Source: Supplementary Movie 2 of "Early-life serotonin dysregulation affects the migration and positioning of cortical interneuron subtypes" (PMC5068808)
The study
The authors ask whether early-life deficiency of the serotonin transporter (SERT), by gene deletion or by prenatal fluoxetine, influences cortical interneurons derived from the caudal ganglionic eminence in mice.

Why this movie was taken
It is part of the slice imaging used to track single interneurons. An E17.5 mouse cortical slice was filmed by confocal time-lapse, shown as maximal projections. White cells express GAD65-GFP, which preferentially labels interneurons from the caudal ganglionic eminence. The frames are labelled only "E17.5 GAD65-GFP", so this is probably the control, but the caption gives no condition and fluoxetine exposure cannot be excluded. One panel, with marginal zone (MZ, red lines) at top, cortical plate (CP, yellow lines) in the middle and intermediate zone (IZ, blue lines) below. Cyan arrowheads mark tracked cells; cyan circles and lines are drawn tracks. The printed clock runs from 0 to 8 h. A scale bar is drawn without a value (matching figure panels use 25 µm).

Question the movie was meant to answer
How do individual GAD65-GFP cells behave over time in each of the three zones?

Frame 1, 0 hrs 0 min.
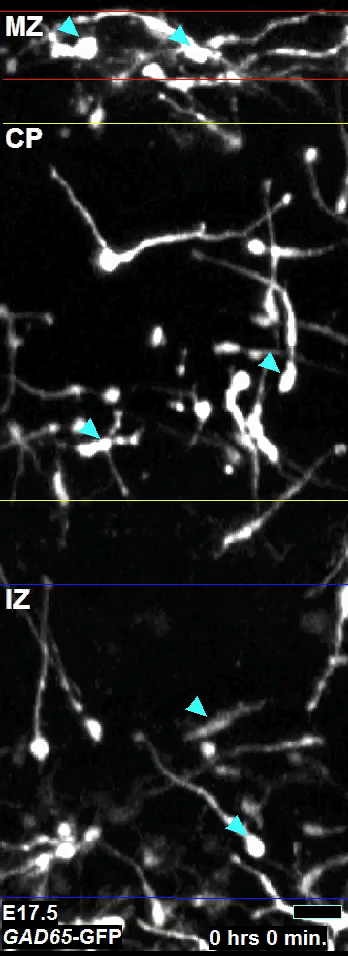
These GAD65-GFP cells are young inhibitory interneurons, mostly born in the caudal ganglionic eminence and still colonising the cortex at E17.5. In other work, such cells travel tangentially through the marginal and intermediate zones, then turn radially into the cortical plate. Each extends a leading process that samples guidance cues, and then the nucleus is pulled forward in jumps (nucleokinesis), driven by microtubules and actomyosin. In culture at this age, low serotonin or a 5-HT3A agonist makes them faster and shortens their pauses (PMC4263148), so losing SERT, which clears serotonin, could alter this behaviour. This slice, probably a control, can show how migration differs between zones.

The population already has the shapes of migrating cells. In the intermediate zone, one tracked neuron projects a long, unbranched process obliquely toward the cortical plate, ending in a swelling that is probably a growth cone. Two neighbours also aim pial-ward, whereas the other tracked cell is a dim spindle lying more tangentially. Cortical plate cells are oriented in many directions: one tracked cell's process climbs toward the pia, then appears to bend parallel to it where another cell crosses, while the other has several short branches, perhaps choosing a direction. Marginal zone cells form a dense mesh, with processes mostly parallel to the pia. Shape suggests heading, but a single frame cannot show who is moving.

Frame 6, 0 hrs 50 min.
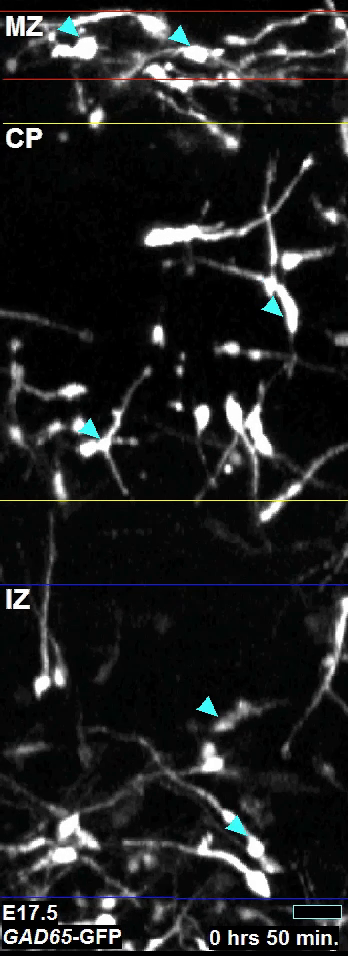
The interneurons are moving in the two-step manner typical of this cell type: the leading process is laid down first, then the soma catches up. The tracked cortical plate cell with the curved process kept its soma still for about 20 minutes, then drove it pial-ward in a burst while the process tip stayed roughly in place. This is nucleokinesis, probably powered by actomyosin contraction behind the nucleus.

Direction is being set by selecting branches. An untracked cell in the upper plate withdrew one of its two processes, then slid its soma into the remaining one. The multibranched tracked cell stayed put but lengthened its pial-directed branch, mostly late in the interval; its other branches persist, so it is not yet committed.

In the intermediate zone, two untracked neighbours advanced toward the plate, as their shapes predicted. The brighter tracked cell extended its process without moving its soma, while the dim one shifted only slightly. Both tracked marginal zone somata barely moved, though 50 minutes could simply be a pause.

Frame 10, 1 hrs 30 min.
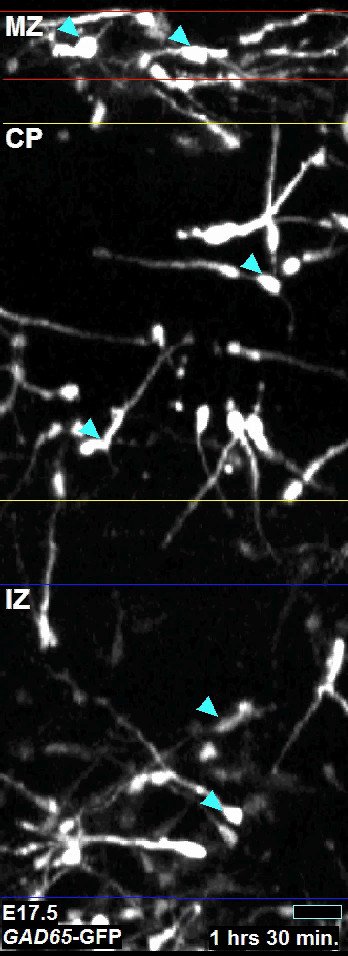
Nucleokinesis has now reached the brighter tracked intermediate zone cell, whose soma slides up the process it had been extending. First its growing end changed: the sideways-bent tip faded while a more pial-directed one lengthened. A swelling sits in the process ahead of the soma; in similar interneurons, it holds the centrosome and Golgi. Nearby, a large untracked neuron grew a side branch, then withdrew it while its soma advanced. Two others travelled in opposite directions along nearly the same path, so this zone has no single direction of flow.

In the cortical plate, the multibranched tracked cell is committing: its pial-directed branch keeps lengthening while its lower branch retracts, though the soma waits. The other tracked cell rounds the bend in its own leading process: its soma leaves the radial stretch from about 1:00 and enters the stretch parallel to the pia, whose tip advances again. The process set the new heading before the soma followed. A second neuron climbs radially across this bend, and its soma now separates pial-ward, so the straight pial-directed process most likely belongs to it.

Both tracked marginal zone somata and the dim intermediate zone cell remain nearly stationary.

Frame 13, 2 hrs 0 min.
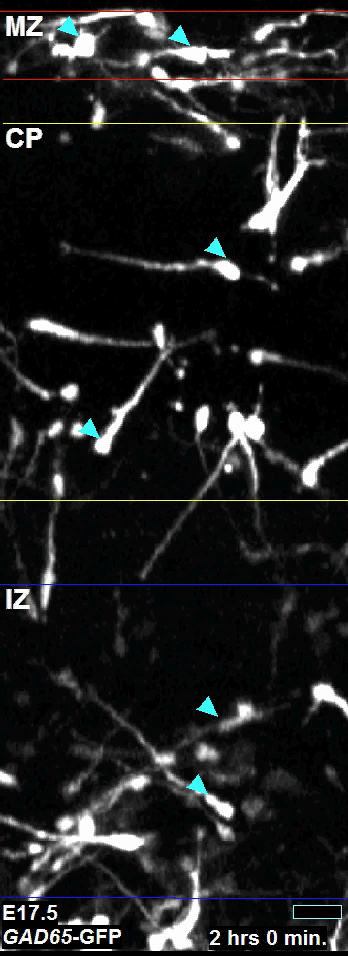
Nucleokinesis is now clearest in the upper cortical plate: the turned tracked cell moves its soma into the swelling ahead of it within about 20 minutes, while its leading tip keeps advancing parallel to the pia and a thin trailing process is left behind. The pial-directed neighbour does not follow, confirming that it is a separate cell.

Branch selection continues alongside. The large untracked neuron nearby pulls its soma up to that neighbour, so the two overlap, while its distal end adds a pial-directed branch beside its tangential one and reaches the upper edge of the plate. Near the side of the intermediate zone, another neuron withdraws one deep-directed branch and moves its soma deeper, toward the remaining one. The lower tracked plate cell has become nearly unipolar, its soma drawn to the base of its long process, so commitment is turning into movement.

In the intermediate zone, the brighter tracked soma creeps forward while the dim one barely shifts, although the swelling at its forward end is brightening; the tracked marginal zone somata still hold position.

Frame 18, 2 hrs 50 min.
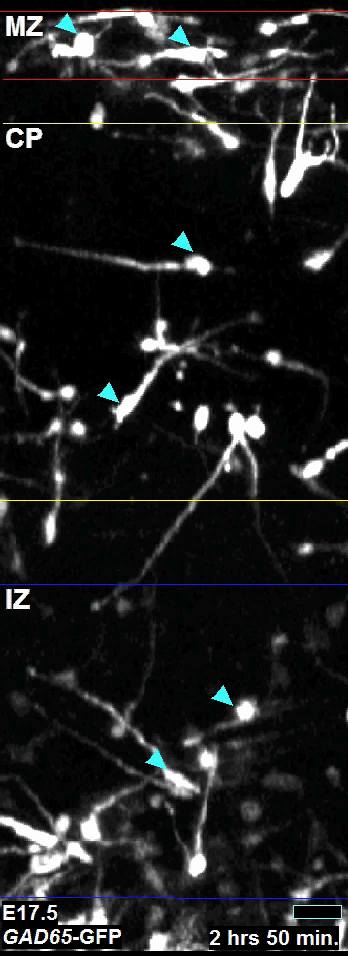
The interneurons are again taking turns between process growth and nucleokinesis. The upper tracked plate cell advances its leading tip first, then its soma follows mainly in the last 20 minutes. The brighter tracked intermediate zone cell holds its soma for about 30 minutes, then drives it into the swelling ahead of it, fitting that swelling's likely role as a centrosome-Golgi pulling site. The lower tracked plate cell confirms its commitment: its soma jumps early, then creeps forward while its pial-directed process lengthens.

The dim intermediate zone cell also takes a step. By about 2:10 to 2:20 its spindle empties into the swelling at its tangential forward end, which becomes a bright, round soma with a thin process behind it, and then it stops.

Untracked cells move in several directions. In the plate, one runs its soma parallel to the pia up to a fork, where a thin pial-directed process appears. Another climbs radially from the intermediate zone border toward the plate, while a stationary plate cell sends a process down to that border. The two overlapping upper-plate neurons draw apart into two somata, each behind its own pial-directed process.

Both tracked marginal zone somata remain in place, now too long for a brief pause.

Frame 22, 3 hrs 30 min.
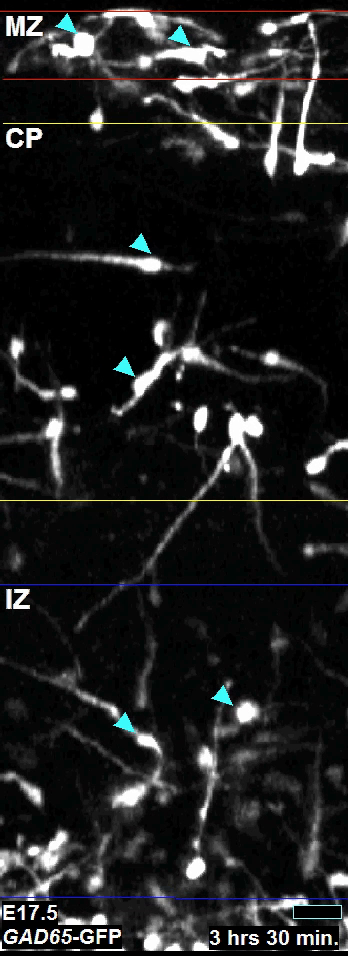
Directional choices are now turning into crossings between zones. In the upper plate, the right-hand of the two overlapping pial-directed neurons extends its leading process through the marginal zone almost to the pia, while both somata shift pial-ward. Near the deep plate border, the climbing untracked cell brings its soma into the plate, leaving a tail behind.

Nucleokinesis follows a different rhythm in each cell. The upper tracked plate cell jumps, rests about 20 minutes, then jumps again, retracting its trailing process. The lower one moves early, then pauses as a thin pial-directed branch appears near its leading end, although overlap leaves the owner uncertain.

The brighter tracked intermediate zone cell no longer waits: its elongated soma bends as it squeezes along its process, probably pushed by rear actomyosin contraction. Beside it, one neighbour pulls its soma the opposite way, while two others head away from it.

The other tracked intermediate zone cell and both marginal zone somata remain parked.

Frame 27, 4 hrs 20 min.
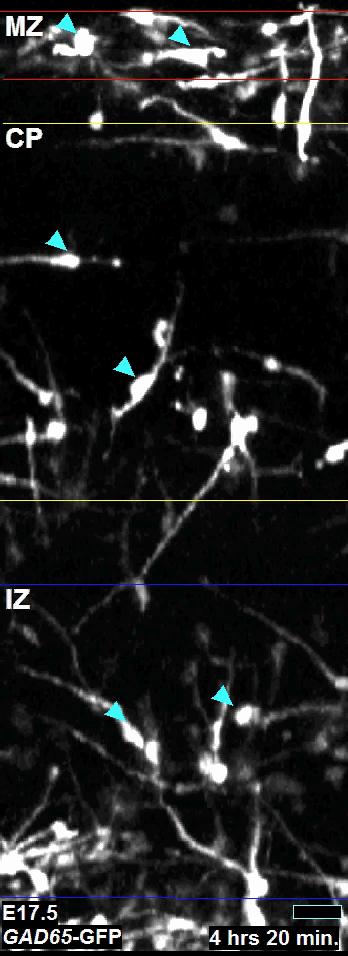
Several interneurons now finish a pause with nucleokinesis. The clearest is an untracked intermediate zone neuron: its soma stretches pial-ward into the swelling ahead within about 20 minutes, then slows beside another soma, supporting the pulling-site idea. The upper tracked plate cell shifts, rests about 20 minutes, then makes its longest run, parallel to the pia.

Traffic between zones continues. A neuron climbs through the intermediate zone to its upper border, while the left-hand pial-directed neuron moves its soma out of the plate toward the marginal zone. Deeper, a large neuron sends a new branch toward the crossing just behind the brighter tracked cell, whose soma advances little; another cell body appears on its trail, perhaps a neighbour using the same path.

The lower tracked plate soma stays put, but its polarity is changing: a thin process lengthens from its rear toward the intermediate zone while the pial-directed one persists. The swelling at its apparent leading end moves away deeper, so I probably merged two cells earlier. Nearby, the paired plate somata lose one of their two deep-directed processes.

The other tracked intermediate zone soma and both marginal zone somata remain parked.

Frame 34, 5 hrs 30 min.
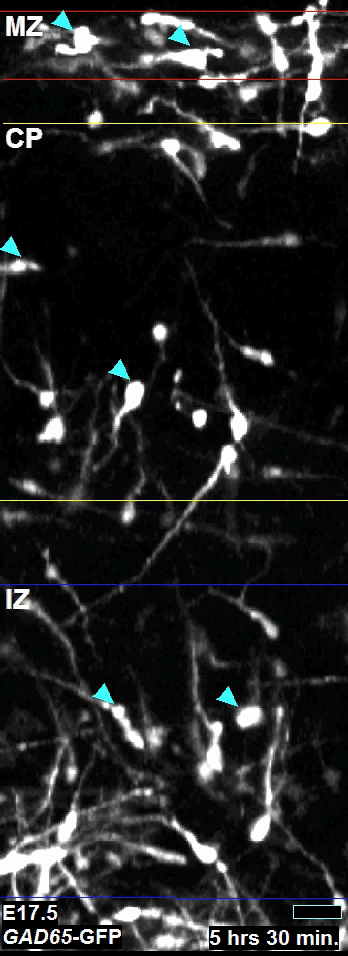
The two pial-directed interneurons climb out of the cortical plate, but only one soma clearly enters the marginal zone. The left soma crosses its lower border between about 4:30 and 4:40; the right one runs up its process mostly between 4:40 and 5:00 and stops just beneath that border, its process spanning the zone and a thin tail left in the plate. Traffic also runs inward: just below the plate's upper border, another neuron lengthens a deep-directed process.

Deep in the intermediate zone, the large "branching" neuron separates into at least two cells, one with a pial-directed process and one with an oblique-to-tangential process, so my "new branch" was probably overlap. The paired plate somata also separate: one extends a long pial-directed process, while the other slides deeper along its own.

The lower tracked plate cell loses its pial-directed process by about 5:20 and keeps the deep-directed one that had grown from its rear. Growing a new front before giving up the old one suggests a polarity reversal, though overlap with the round cell above blurs the retraction. The upper tracked cell creeps parallel to the pia, then jumps in the last 10 minutes. The brighter tracked intermediate zone soma stretches into its process with little net advance; the other three tracked somata stay parked.

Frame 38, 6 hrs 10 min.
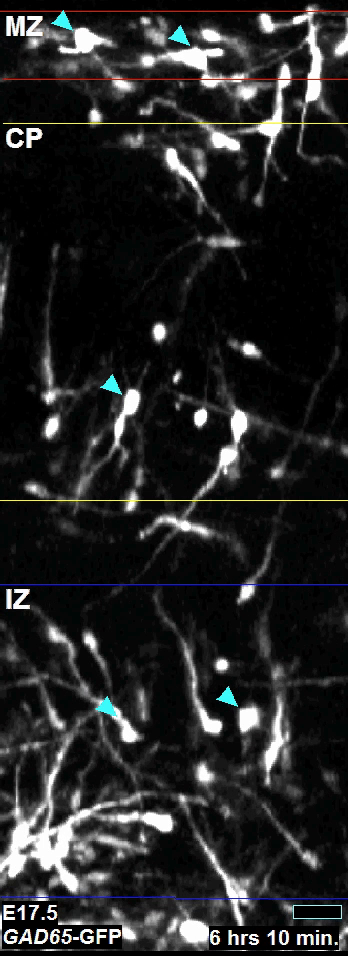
Nucleokinesis is now clearest deep in the intermediate zone. The large tangential neuron first squeezes forward, two bulges showing at 5:40, then its soma runs along its bent leading process. The deep process behind it stays in place, so it belongs to another cell. A neighbour's soma climbs pial-ward, while another neuron sinks from the zone's upper border, so flow remains bidirectional. The zone is also filling: its labelled area is now about twice that at 4:10, probably because interneurons are arriving from the dense stream below, though some may rise into the imaged depth.

Reorientation is also visible. Near the upper border, a neuron slides its soma up into a long radial process aimed at the plate. In the plate, a tangential neuron runs parallel to the pia as its leading process sprouts deep-curving branches, perhaps preparing a turn.

Entry into the marginal zone may not be final: the left crossing neuron's soma drifts back toward the plate as a deep-directed process grows, though a soma travelling along the border could own it. The lower tracked plate soma edges deeper, favouring reversal. The upper tracked cell reaches the field edge by about 5:50 and leaves. The brighter tracked intermediate zone cell loses its forward bulge without advancing; the other three stay parked.

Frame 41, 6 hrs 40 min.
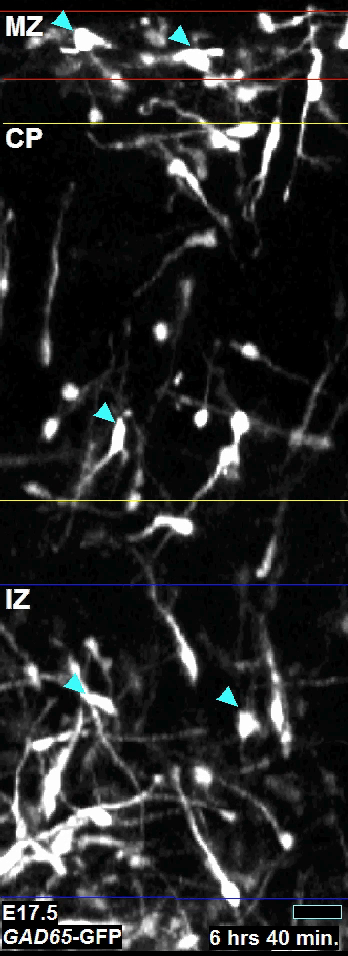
The brighter tracked intermediate zone interneuron restarts obliquely pial-ward: a swelling forms ahead of its soma by 6:20, then the soma merges into it and advances, tapering behind. This again fits nucleokinesis, probably with forward pulling and rear actomyosin contraction. A radial neighbour climbs steadily toward the plate, while a larger neuron pulls its soma out of the deep cluster along its pial-directed process.

Polarity reversal is now better supported. The lower tracked plate soma follows its deep-directed process, mostly in the last 10 minutes. The left crossing neuron draws its soma back from the marginal zone into the plate, behind a lengthening deep process. A separate tangential soma becomes distinct at the border, so overlap no longer readily explains this retreat; crossing was reversible. Below them, the tangential plate neuron's soma moves toward an oblique deep process, supporting the suspected turn.

Both tracked marginal zone somata and the other tracked intermediate zone soma remain parked.

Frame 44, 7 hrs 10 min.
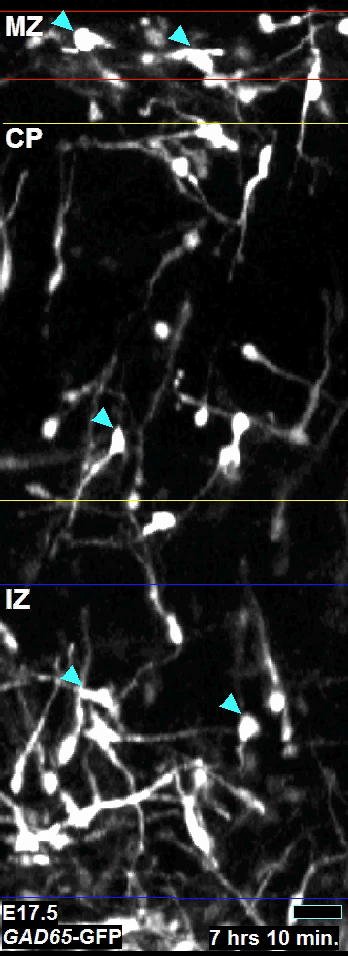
Interneurons pass one another along crossing routes in the intermediate zone while individual cells resume nucleokinesis. The brighter tracked soma makes a small further advance and then rests. A neighbour that had been sinking toward it merges with its outline, and a soma then emerges on the deep side by 7:00 and separates by 7:10, sliding down a pre-existing process. It is probably that descending neighbour passing through; the tracked soma had already made its pial-ward step before this and keeps its new position. Meanwhile, the large deep neuron climbs steadily along its pial-directed process, and the one nearing the plate advances with a thin trailing process.

In the plate, a radial neuron drives its soma pial-ward, fastest in the first 10 minutes. The left crossing neuron keeps retreating deeper, its forked tip replaced by one longer process, confirming reversal. Another cell withdraws its tangential end as its pial-directed process becomes prominent, probably turning.

The tracked plate soma pauses; the marginal zone pair and other tracked intermediate zone cell stay parked.

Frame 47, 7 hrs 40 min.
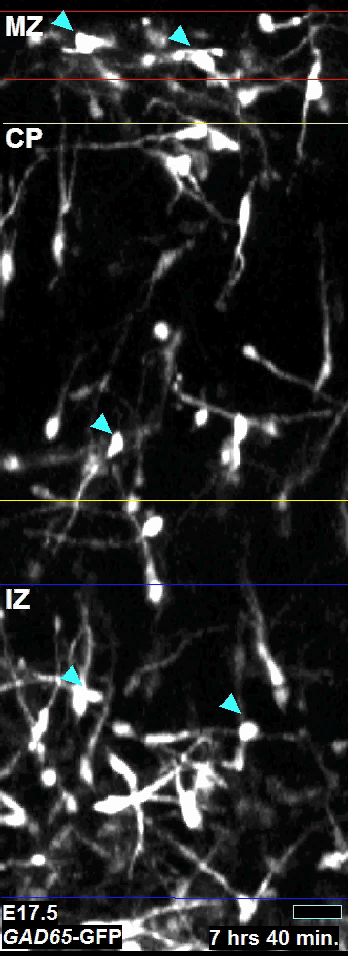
Interneurons are sorting onto separate routes at the crowded intermediate zone crossing. The cell mass beneath the brighter tracked neuron resolves into two cells: one soma follows its deep-directed process, whose tip lengthens, while another enters the tangential process and runs along it after 7:20. What I called one descending neighbour was therefore at least two cells. A large soma also travels tangentially along its own process, mostly in the last 10 minutes, rounding behind its leading process as expected for nucleokinesis. Another soma climbs up to the brighter tracked cell, blurring its outline.

Two choices in the plate become movement. The neuron that withdrew its tangential end drives its soma into its pial-directed process, confirming the turn. The retreating crossing neuron continues deeper as its tip advances, with its soma moving most in the last 10 minutes. Meanwhile, a radial neuron reaches the intermediate zone's upper border.

The tracked plate soma remains paused, and the other three tracked somata stay parked.

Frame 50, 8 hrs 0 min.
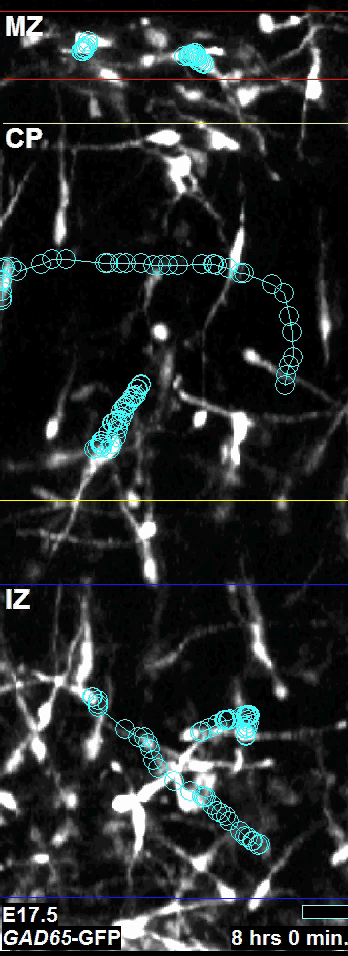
The tracks summarise zone differences, while nucleokinesis continues in untracked interneurons. Both tracked marginal zone cells only jittered in place. In the plate, one cell travelled far parallel to the pia after an initial radial stretch, its last points turning deeper at the field edge, while the other covered a short oblique path out and back. The brighter intermediate zone cell made long oblique progress, with position clusters and gaps marking pauses and jumps. The other took a short tangential step, rounded up and crept slightly deeper, so "parked" overstated its immobility.

At the deep crossing, a soma slides from the pial-side arm into the deep-directed process, which thickens; another process extends its tip tangentially beyond its soma. The climbing soma passes the brighter tracked cell without carrying it along, so sharing a route does not couple their movement.

The plate population has become more radial: about 60% of process signal now runs within 30 degrees of radial, against 35 to 40% over the first five hours. The retreating neuron keeps its deep heading behind a long thin process, while a turned radial neuron climbs steadily. Different responses to similar surroundings probably reflect each cell's own guidance state; these few tracks cannot establish zone averages or a SERT effect.

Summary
GAD65-GFP interneurons colonise the cortex by alternating leading-process growth with nucleokinesis, in which the soma jumps into the process ahead, probably through forward microtubule pulling and rear actomyosin contraction. The upper tracked plate cell climbed toward the pia, rounded the bend already drawn by its leading process by 1:30, then ran parallel to the pia in jumps and rests until it reached the field edge around 5:50. The lower one moved obliquely pial-ward by 3:20, grew a deep-directed process from its rear, lost its pial-directed one by about 5:20, and returned deeper by 6:40. In the intermediate zone, the brighter tracked cell migrated obliquely pial-ward over most of the movie, with long pauses (about 120 µm net if the bar is 25 µm), while the dimmer one took a short tangential step around 2:10 and settled. Both tracked marginal zone somata stayed in place for 8 hours. Untracked cells exchanged between zones: one plate neuron entered the marginal zone by 4:40 and retreated from about 6:00, while another stopped just beneath its border at about 5:00 with its process across it. As a population, the intermediate zone filled with labelled cells after about 4:10, and plate processes became more radial after about 5:00. Overlap in the projection made several branches and some cell identities uncertain.

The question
The movie answers this partly. Individual behaviour is clear, and the 8:00 tracks show it best. The two marginal zone cells jitter in place. In the plate, one cell turns and travels far, while the other goes out and back (compare 0:00, 3:20 and 6:40). In the intermediate zone, one cell makes long oblique progress and the other moves little. Cells therefore differ within the plate and intermediate zone as much as between zones. Untracked marginal zone cells do move (4:20 to 6:40), and in a matching movie from the same paper, also without a stated condition, one tracked marginal zone cell wandered back and forth along the zone, so this pair does not show that the zone is static. Two cells per zone in one slice cannot establish zone averages or any SERT effect.

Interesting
Marginal zone entry appears reversible: one neuron entered by 4:40 and was back in the plate by 6:40. It may be sampling the zone, or responding to a changing balance of attraction and repulsion. Confidence is moderate, because somata overlap at the border. Sparse labelling with full z-stacks would test identity; blocking CXCR4 would test whether CXCL12 helps retain such cells.

The parked marginal zone cells stay put among moving neighbours. This need not mean poor health: in living newborn mice about 40% of marginal zone interneurons moved less than 5 µm in an hour (PMC3236753). They may have settled or be in a long pause. The immobility is certain, its cause is not. Longer imaging, calcium imaging and later marker staining could distinguish these.

Intermediate zone neurons use crossing routes in opposite directions (7:10 to 8:00), suggesting that cell-intrinsic state or different receptors, rather than one shared gradient, sets heading. Confidence is moderate for opposing traffic and low for the cause. Three-dimensional tracking followed by receptor profiling of the same cells could test this.

The lower tracked plate cell grew its new front before losing the old one, so reversal may be a branch choice made across the soma rather than a stop and restart. Confidence is moderate, because other processes cross it. Labelling the centrosome would show whether it moves to the new side first.

